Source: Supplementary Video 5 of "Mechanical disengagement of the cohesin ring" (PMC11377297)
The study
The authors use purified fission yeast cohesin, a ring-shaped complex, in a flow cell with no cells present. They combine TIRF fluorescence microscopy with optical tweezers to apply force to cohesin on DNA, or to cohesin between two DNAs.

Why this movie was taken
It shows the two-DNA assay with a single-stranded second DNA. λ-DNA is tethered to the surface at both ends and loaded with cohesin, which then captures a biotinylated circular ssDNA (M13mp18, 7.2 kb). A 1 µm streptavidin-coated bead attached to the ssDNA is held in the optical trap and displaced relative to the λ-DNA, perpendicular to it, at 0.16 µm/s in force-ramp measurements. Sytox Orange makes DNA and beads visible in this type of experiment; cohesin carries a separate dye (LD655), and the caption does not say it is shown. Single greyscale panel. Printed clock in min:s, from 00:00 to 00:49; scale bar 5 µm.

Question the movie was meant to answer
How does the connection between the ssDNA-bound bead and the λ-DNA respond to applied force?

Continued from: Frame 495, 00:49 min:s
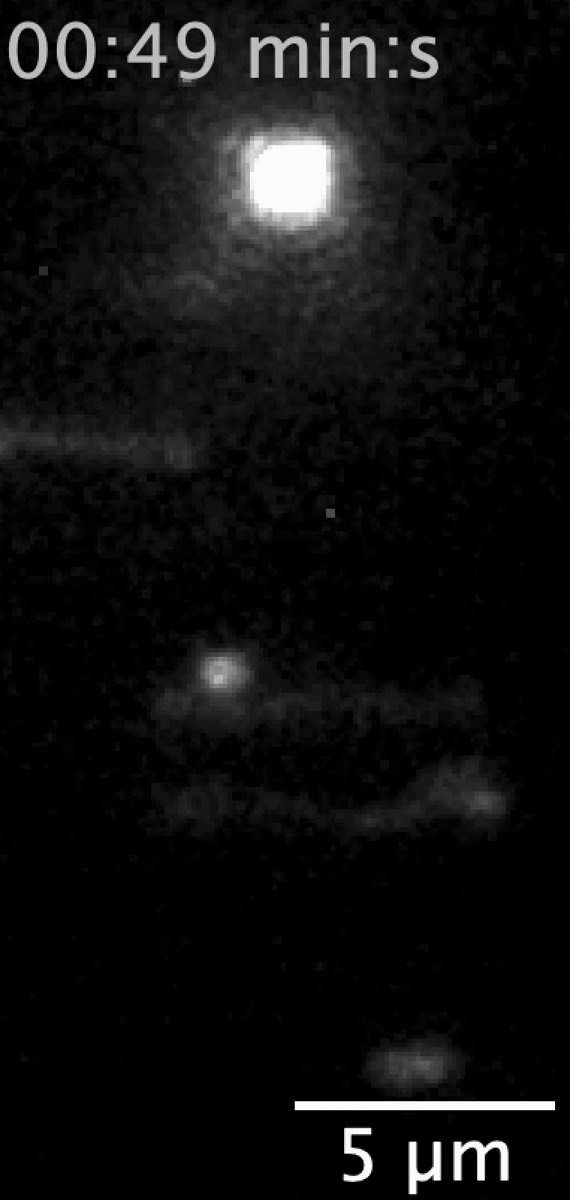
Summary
Cohesin should hold doubly anchored λ-DNA to circular ssDNA on a trapped bead, so pulling them apart bends the λ-DNA into a V and loads the link. The bead first wanders by about 0.3 µm, then is caught by the trap at about 2 s and held to about 0.02 µm. From about 7 s the surface-anchored DNA recedes steadily at 0.27–0.29 µm/s, and slack is taken up. A neighbouring doubly tethered DNA is carried past the bead (9–18 s) and later crosses the V as a separate band; it probably made up much of the loose arch at 18–23 s. Slack λ-DNA arms are suggested from about 15 s and straighten from 25 s.

By 33 s two straight arms converge at the bead. Once their total length exceeds about 16.5 µm, near 36 s, the bead starts to be drawn toward the λ-DNA, reaching about 0.2 µm at 43 s as the V narrows to about 30°. Then both arms vanish and the bead snaps back within about 0.6 s. The λ-DNA lies slack between its two anchors, with the neighbouring strand beside it, and no V re-forms by 49 s.

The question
The movie shows that the connection bears load and then fails abruptly. It takes up slack first, holds while the λ-DNA is stretched, and displaces the bead increasingly from about 36 to 43 s before one sudden release. The bead's recoil and the intact anchors place the break between λ-DNA and bead. The authors' caption attributes the detachment to rupture of the cohesin ring. That is a good reading, but it rests on evidence outside this movie: ssDNA breakage, biotin detachment or λ-DNA stuck to the bead would look the same here. Cohesin and ssDNA are not resolved, and without trap stiffness the bead's shift cannot be turned into piconewtons. Sliding along the λ-DNA is not tested, because the bead and anchors set the arm lengths whether or not DNA slips through the ring.

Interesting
1. The bead's shift is a visible force record. In the companion movie with a dsDNA second molecule, the bead is also drawn toward the λ-DNA, by about 0.1 µm, and snaps back at release. Confidence that this reports load is high, but the two shifts cannot be compared as forces unless trap stiffness was the same. Reading the trap signal against these images would give rupture forces.

2. Release could be forced or spontaneous. Second-ssDNA capture is relatively labile in bulk assays [PMC5786502], and another movie of this paper is captioned as spontaneous ssDNA release. Failure at the largest bead shift favours force, but one event cannot decide; confidence is moderate. Holding the bead at several constant forces and measuring lifetimes would separate these.

3. Just before rupture the λ-DNA arms total about 20 µm, beyond the unstained 16.5 µm. Sytox Orange binding increases with tension and lengthens DNA by about 0.34 nm per dye [PMC4557362], which could explain this, but overlapping slack DNA at the arm ends or a scale error could contribute. The pull rate is also above the stated 0.16 µm/s, and the dsDNA companion movie shows nearly the same 0.28 µm/s, so the difference probably lies in the set-up or the display calibration. Stage logs would settle it, and the rate matters because rupture force depends on loading rate.

